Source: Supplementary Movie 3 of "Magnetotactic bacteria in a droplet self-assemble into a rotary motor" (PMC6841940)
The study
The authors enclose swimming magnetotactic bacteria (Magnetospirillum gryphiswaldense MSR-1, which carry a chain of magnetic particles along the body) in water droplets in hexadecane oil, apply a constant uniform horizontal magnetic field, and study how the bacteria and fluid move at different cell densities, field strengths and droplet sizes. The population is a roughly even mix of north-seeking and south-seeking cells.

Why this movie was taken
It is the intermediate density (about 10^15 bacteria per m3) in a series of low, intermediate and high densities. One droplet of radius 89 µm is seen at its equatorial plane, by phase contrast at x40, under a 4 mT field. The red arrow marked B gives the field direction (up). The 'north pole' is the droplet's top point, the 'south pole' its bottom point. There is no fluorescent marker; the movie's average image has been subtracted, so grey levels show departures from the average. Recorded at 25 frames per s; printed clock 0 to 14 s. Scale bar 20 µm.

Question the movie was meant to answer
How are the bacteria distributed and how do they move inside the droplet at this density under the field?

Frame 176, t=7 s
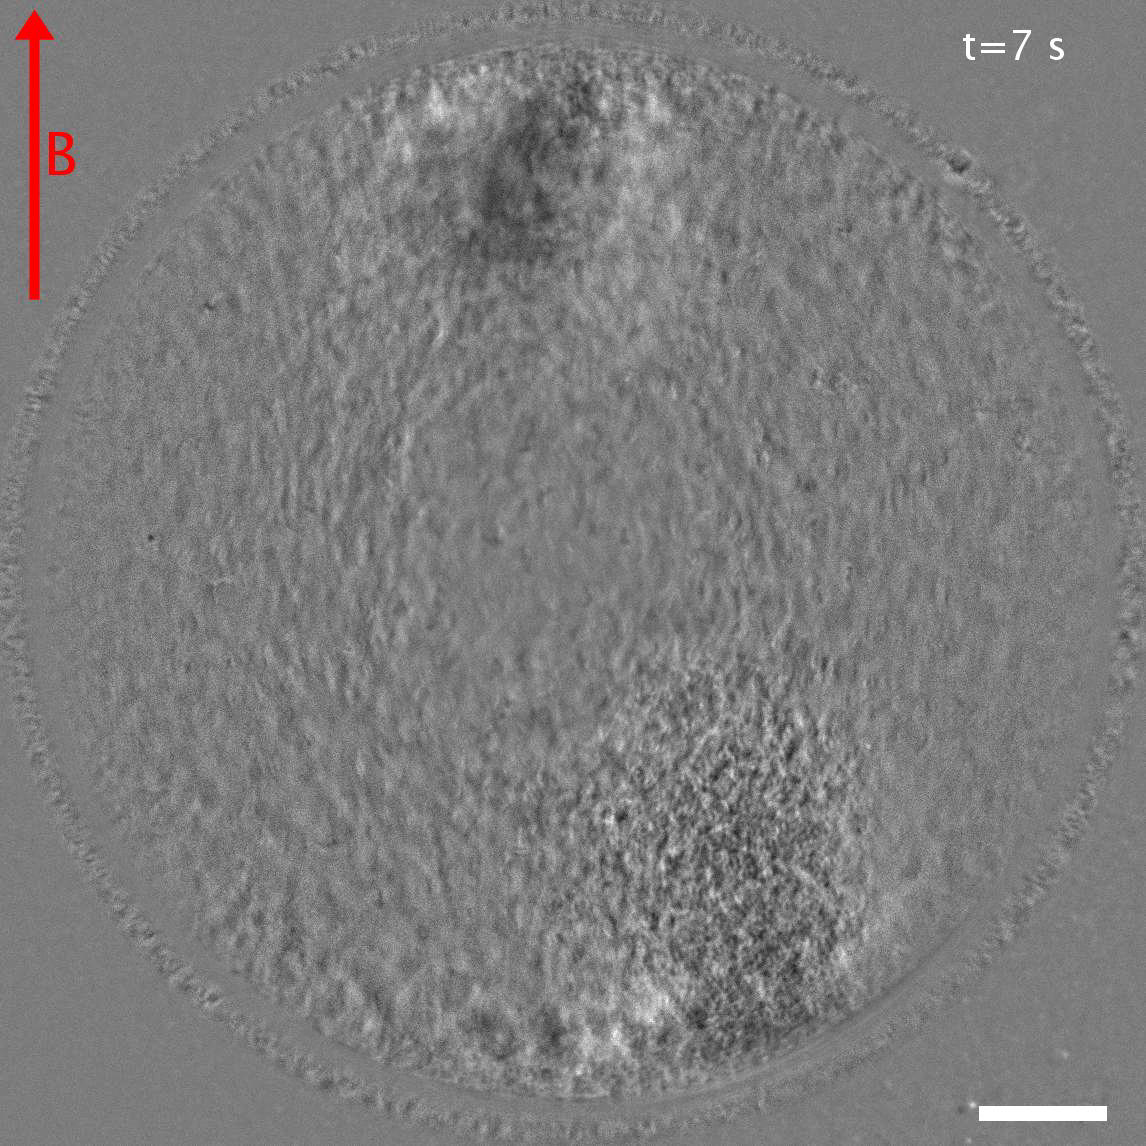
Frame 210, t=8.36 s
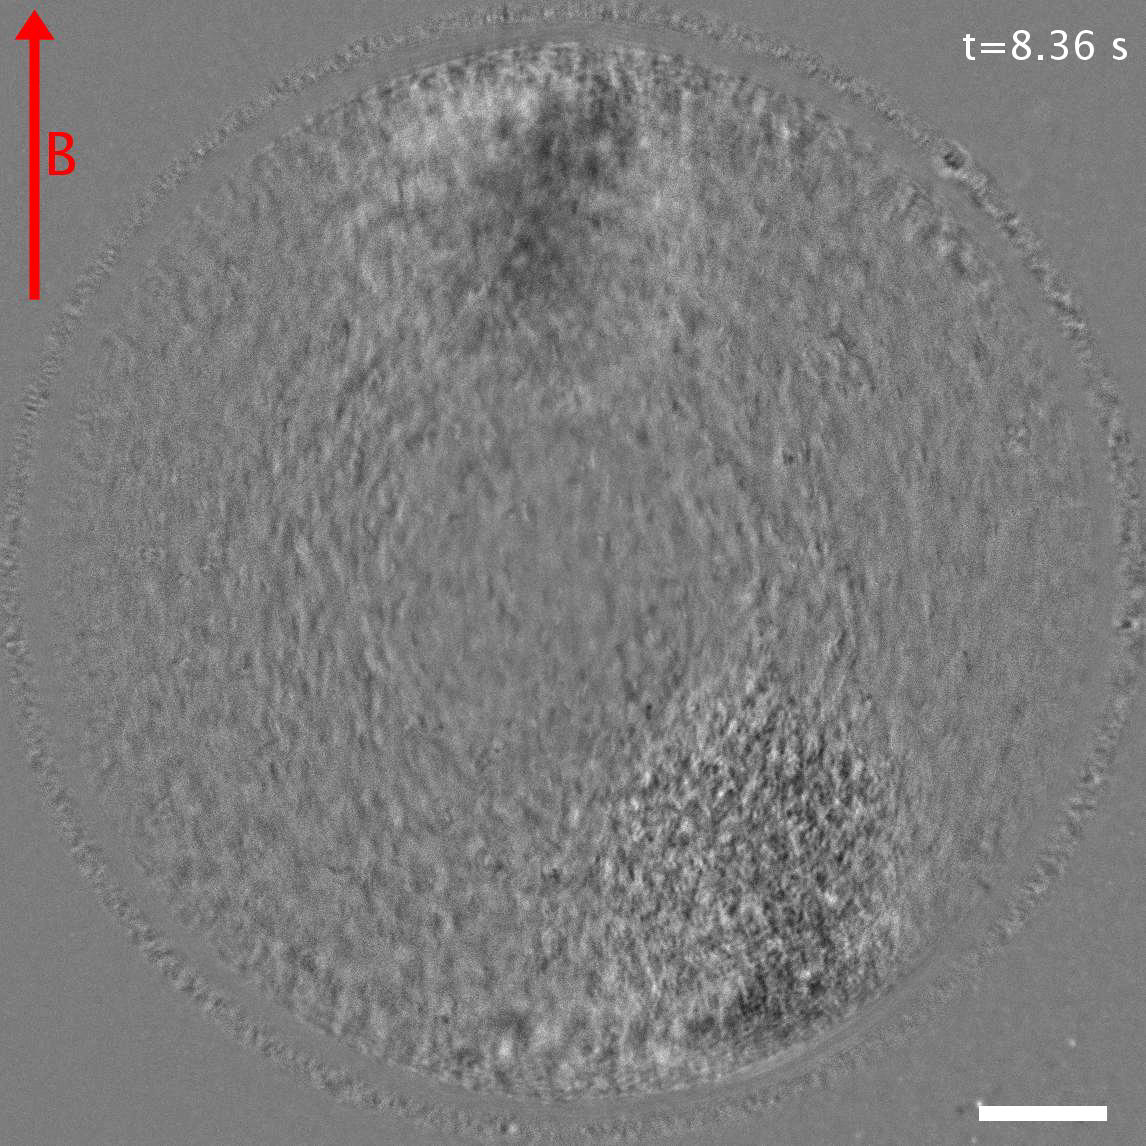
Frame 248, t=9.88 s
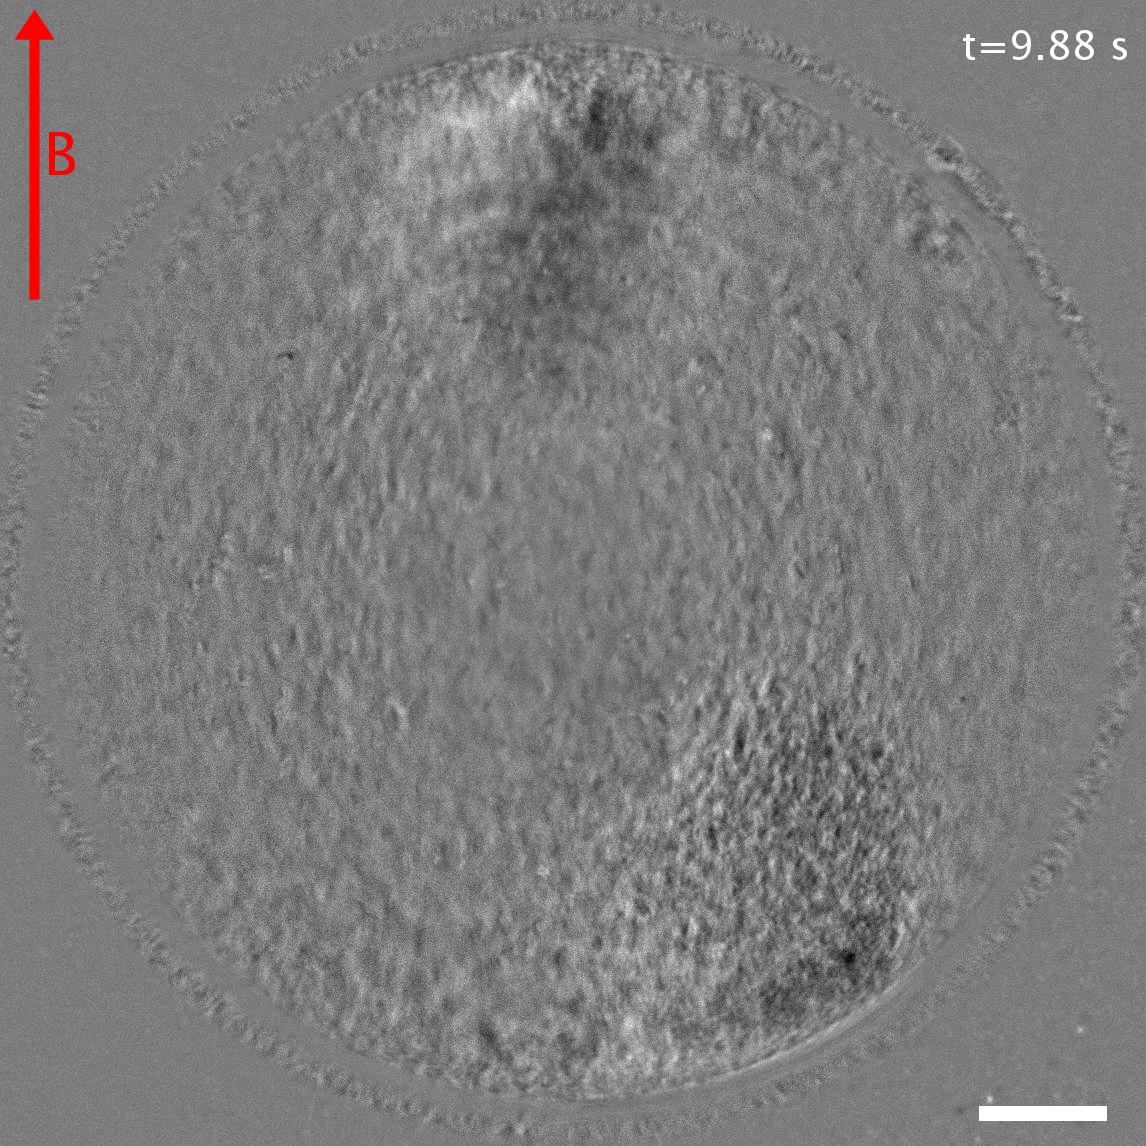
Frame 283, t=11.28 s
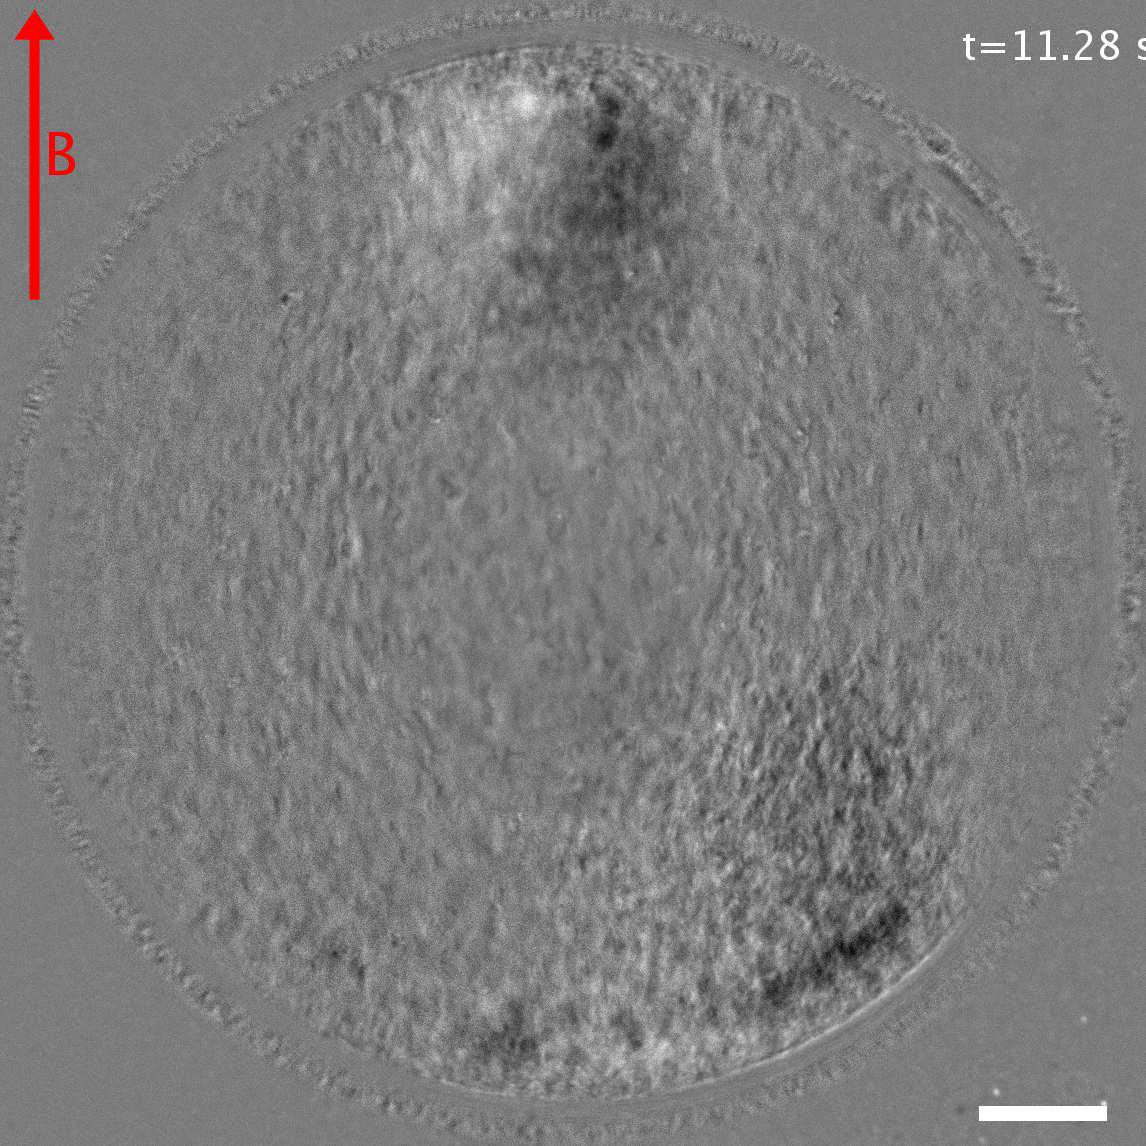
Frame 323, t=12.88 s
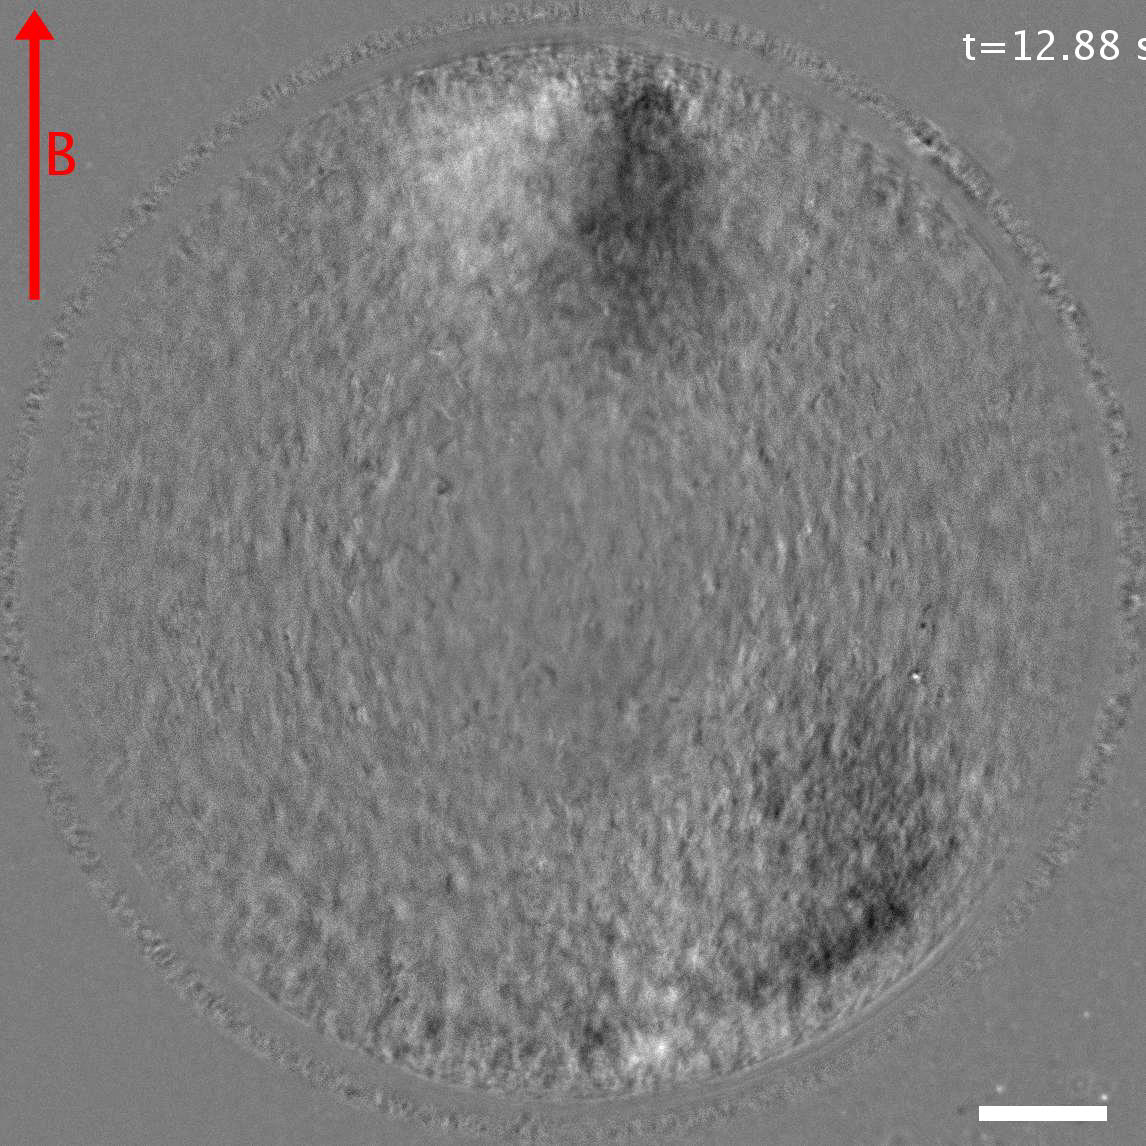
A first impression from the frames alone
Rotation stops although the two crowds remain laterally separated; loss of opposite-side placement may matter more than one failing jet. Frames and notes: counterclockwise transport runs at 2 to 3 µm/s while north-seekers sit left and south-seekers right of the axis. It fades to nothing after north-seekers cross to the right. Inference: with crowds on opposite sides, the northern jet drives fluid down on the left and the southern jet drives it up on the right, so both support one counterclockwise vortex. With both on the right, the northern jet opposes the upward right-flank flow. The notes credit only the failing southern jet. Yet the lateral distance between crowds does not shrink (roughly 25 µm at the start and 30 to 35 µm at the end, rough readings), so a simple force couple of constant strength would predict continued rotation. Placement about the axis, wall screening of the southern crowd, or jet strength must therefore set the vortex.

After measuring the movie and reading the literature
Droplet rotation fades as bacterial crowds leave opposite sides
In one droplet of magnetic bacteria the slow central rotation dies away over 14 seconds although the two bacterial crowds stay about as far apart sideways; the main swirl near the southern crowd first drifts off-centre and then weakens, while an opposing swirl near the northern crowd persists.

Magnetic bacteria in this droplet gather in two crowds, north-seekers at the top and south-seekers at the bottom. The first reader saw the central rotation die although the crowds stayed apart sideways, and proposed that the side of the axis each crowd occupies matters. This is one event in one droplet, so cause cannot be tested here: core speed correlates about equally with north position, south position and the southern stream, and second-to-second changes correlate with none.

The observation holds. Core speed fell from about 2.4 µm/s counterclockwise to 0.1±0.2; a polar correlation also fell and a synthetic control was recovered. Mean-subtraction distorts apparent positions, so I located crowds by frame-to-frame activity: separation stayed at 20-27 µm, and a fit allowing for the subtraction gave a growing one. An equal, constant force couple fails in a rough no-slip-sphere model; unequal or varying forces fit well or badly according to how crowds are located.

Two details need correcting. The decline began around 3 s and was half complete by about 8 s, before the northern crowd crossed the axis at 10-11 s. And the measured flow left of the northern crowd points up, not down, in a clockwise roll opposed to the core, though some vectors may be swimmers.

The flow resolves into two opposed rolls. The southern, counterclockwise one nearly kept its strength to about 8 s while drifting right, then lost about two thirds by 13 s, robustly to smoothing and bootstrap; at a longer lag its position is less steady. The southern upward stream vanished in those seconds. The northern roll was roughly steady from 2 s. Upper-right flow turned slightly downward as the northern crowd crossed, which fits the reader's idea of opposition, but southern drift and failure alone could explain the stop.

Other movies: in Movie 7 (1 of 3) dark regions sat top right and bottom left during clockwise rotation (-6 µm/s), and top left and bottom right during counterclockwise rotation (+6). Rotation changed sign near 10.5 s, before the dark regions swapped near 12-13 s, so placement did not lead there. Movie 4 rotated clockwise with no consistent placement; Movie 2, with crowds near the axis, barely rotated. None shows this decay.

The source paper already plots the two polar rolls (Fig 2b), draws diagonal placement (Figs 4b, 5c-e), explains how it reinforces rotation, and calls these jets continually moving. I did not find the decay or the same-side state there, nor in a limited search. What is left as new is a time course of one event, of modest interest.

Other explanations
A. Southern drift plus southern jet failure, with no northern effect (about 45%, the causal rival hardest to exclude). For: the southern roll, upward stream (fraction up 0.51 at 7 s, 0.14 at 9 s, 0.03 at 11 s) and south-crowd activity (311k to 118k) fall with the late core speed. Against jet failure ALONE: the core loses 40% by 7 s while the southern roll (156) and up-stream (5.2 µm/s) are undiminished; drift is needed too.
B. Reader's mechanism, northern jet driving fluid down on the left and both jets supporting one CCW vortex (about 10%). For: opposite sides go with CCW; upper-right flow turns from +1.5 to -0.4 µm/s late, as the north crowd crosses. Against: left of the north crowd the measured flow is UP, about 3 µm/s throughout; downward flow is near x=-3 µm at 4-10 s and x=+12 at 11-14 s; the northern roll is CW from 2 s. Caveat: the upward vectors may be north-seekers swimming.
C. Constant force couple in a no-slip sphere. Equal forces fail (R2 0.06, -0.01; about 5%). Unequal constant forces give 0.83 or 0.48; constant north plus activity-weighted south 0.92 or 0.25; activity-weighted both 0.79 or 0.85, according to how crowds are located. South alone, activity-weighted, fits badly (-0.30, -0.86), which speaks against A but only inside this model, whose northern flow sign disagrees with PIV. Cannot rank placement against strength.
D. Mean-subtraction or focus artefact as the cause of the rotation loss (about 5%): two correlation methods and a control argue against it. Focus may explain the fall in northern activity.

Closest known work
PMC6841940 (source, opened) is nearest: it has the two polar recirculation zones, unstable moving jets at this density, and diagonal placement tied to rotation sense. Left as new: the time course in this one event (southern roll drifts then collapses, core mean stops, separation kept). PMC7419309 (opened, selected passages): wall plumes and convection cells of magnetotactic bacteria, which merge over time; but capillaries with one dominant polarity, no two-pole droplet. PMC11929451 (abstract opening only): vortex reversals in confined bacterial suspensions, no magnetic crowds. PMC12541401 (abstract opening only): E. coli self-organisation in droplets, no field.

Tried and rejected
Small-window PIV: too noisy. Kymographs (6): qualitative only. Lag-20 polar correlation (9): decorrelated in crowds. Dark-lobe centroids (10): biased by mean subtraction. Stokes model (18): depends on the position estimate and predicts downward flow at the north crowd, which PIV does not show. Correlation and 1-s differences (38): cannot separate north position, south position and jet. My earlier statement that the northern roll grew strongly was narrowed: it is about steady from 2 s in the bootstrap and at lag 10 (38). First multi-movie script ran out of memory (32), redone in 37. Darkness in Movies 4 and 7 is a rough density proxy; authors warn of phase-contrast inhomogeneity (15).

